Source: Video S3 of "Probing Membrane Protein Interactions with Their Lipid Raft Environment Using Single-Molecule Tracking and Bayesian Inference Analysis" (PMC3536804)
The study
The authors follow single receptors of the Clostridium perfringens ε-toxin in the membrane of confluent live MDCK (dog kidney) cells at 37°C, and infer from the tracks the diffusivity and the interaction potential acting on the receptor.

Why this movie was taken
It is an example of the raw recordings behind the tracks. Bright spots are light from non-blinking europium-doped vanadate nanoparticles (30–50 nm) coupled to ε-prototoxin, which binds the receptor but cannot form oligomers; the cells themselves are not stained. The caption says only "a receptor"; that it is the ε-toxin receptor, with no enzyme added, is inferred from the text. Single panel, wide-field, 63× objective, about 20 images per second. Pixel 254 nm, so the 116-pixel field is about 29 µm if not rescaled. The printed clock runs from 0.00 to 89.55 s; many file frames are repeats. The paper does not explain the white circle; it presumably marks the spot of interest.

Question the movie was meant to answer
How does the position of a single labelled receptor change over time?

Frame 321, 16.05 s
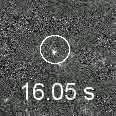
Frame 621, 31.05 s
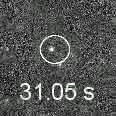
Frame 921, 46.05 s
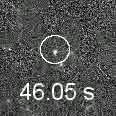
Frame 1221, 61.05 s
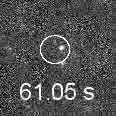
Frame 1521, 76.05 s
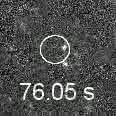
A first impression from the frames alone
The hold loosens some 20 s before the receptor escapes. The notes measure average steps growing from about 0.21 to 0.29 µm per 0.15 s and the mean squared displacement plateau rising from 0.07–0.09 to about 0.2 µm² after 31 s, with the receptor's signal unchanged. The range then reaches about 1.1 µm before the hop. Larger short-time steps as well as a higher plateau suggest that friction fell too, and not only that the spring weakened. Inference: the local lipid or actin environment remodelled, which lowered the barrier. One track cannot show that loosening causes escape.

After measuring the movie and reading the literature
A membrane receptor roams wider before it hops
In the one recording available, a toxin receptor held in a small patch of membrane began to roam more widely about 20 seconds before it jumped to a neighbouring patch; whether its patch softened or it had shifted to a wider spot is not settled, and nothing shows that this caused the jump.

This rests on one receptor and one hop. The test that would link loosening to escape, many tracks aligned on their hops, cannot be run. The test for falling friction was run and was not significant.

What is seen holds up. I tracked all 599 decoded images. Mean steps rise from 0.21 to 0.29 µm per 0.15 s and the mean squared displacement plateau from about 0.08 to 0.22-0.24 µm². The change falls near 33 s, and 0 of 1,000 constant-parameter simulations matched it. The hop follows at 53 s.

It is not a measuring artefact. Brightness and fitted error barely change, and artificial spots are located equally well throughout. The field drifts by over a micrometre, faster after 30 s, but removing the drift leaves the effect.

A spring model gives a stiffness near 60 before and 20 kBT/µm² during the loose period, even when 29.5-35 s is left out and a larger error assumed. Diffusivity goes from 0.18 to 0.25 µm²/s, not significantly. Simulations with unchanged diffusivity give apparent ratios of 0.67-1.40, against 1.43 observed.

Softening must be told from a move into a wider part of a fixed domain. The centre shifts by 0.35 µm at about 30 s, and the source paper shows domains with sub-wells and extensions. In places visited in both periods, steps are larger later, 0.28 against 0.21 µm. But that ratio runs from 1.06 to 1.46 with the drift offset, grid and period chosen, and fixed two-well landscapes reach 1.25-1.32 at their 97.5th percentile. Adding a barrier left only 14 usable runs, of which one reached 1.35: inconclusive. Holding a receptor in the tight well for 30 s took a barrier near 5 kBT, higher than the paper's averages for hops, 0.5 and 2.6. I put softening at 45% and fixed substructure at 38%.

The link to escape is weaker. The motion was quiet again at 38-40 s. Stiffness recovers only partly after the hop, to 32, as a regional change or a softer second well would give. In the enzyme movies, at least one of eight wells widens and narrows with no visible hop.

The paper does not report this. It fits hopping tracks as static landscapes and follows stiffness in time only after enzymes. The authors later detected loss of confinement on this receptor, again after cholesterol oxidation. They exclude actin as the confining agent. What is new is one dated, apparently untreated example. Its cause is untested.

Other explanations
1. Fixed substructure: at about 30 s the receptor moved into a wider sub-well of an unchanging raft, then hopped. About 38%. For: the centre moves from x 13.37 to 13.02 µm at 29-31 s, just before the change point; the paper shows sub-wells (Fig. S20) and 15 tracks with lateral extensions (Fig. S23). Against: matched-place steps and the barrier needed. Not excluded.
2. A change in cell mechanics or height loosening the region generally. About 10%. For: drift quickens about 2.7-fold at a similar time and motion stays larger after the hop. Against: neighbours are too dim to test mobility; one coincidence.
3. Localisation error, drift, compression or tracking swaps. About 3%. Against: planted spots, steady amplitude, no steps over 1 µm, no repeats.
4. Chance fluctuation of a constant well. About 2%. Against: 0 of 1,000 simulations.
5. Change in the label's linkage, such as loss of a second bond. About 2%; not tested. The paper estimates multiple binding as negligible.

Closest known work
PMC3536804 (opened; source): nearest. Same receptor; softening with faster diffusion after cholesterol oxidase or sphingomyelinase; hops from static maps; proposed raft coalescence. Left as new: in 1 apparently untreated track (no enzyme is inferred), wider roaming dated about 20 s before a hop.
PMC3869729 (passages opened): same receptor with a sliding-window model choice; confined-to-free change as cholesterol is oxidised. Differs: drug-driven, loss of confinement and no hop.
PMC6226389 (passages opened): hidden Markov model of free motion and a harmonic well with a diffusing centre, GM1 in model membranes. Differs: artificial membrane, millisecond trapping, single well strength.
PMC8394669, PMC4997016 (openings of abstracts only, not opened): transient trapping; raft substructure in model membranes.
The 2012 paper cited as reference 22 (domains stable beyond 10 minutes) was not found in the search.

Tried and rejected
Noise: planted-spot error unchanged. Repeats or splices: none. Drift: real, but removing it does not remove the effect. Jitter of neighbours as a mobility control: too noisy; flat MSD. Constant diffusivity: not rejected. Fixed two-well landscape: the no-barrier version was too easy to beat, as its wells mix in seconds; the barrier version left too few runs. So not excluded. Videos S1 and S2: rendered potentials, crude widths. Data at 78-90 s are less secure because the spot nears the drawn circle.

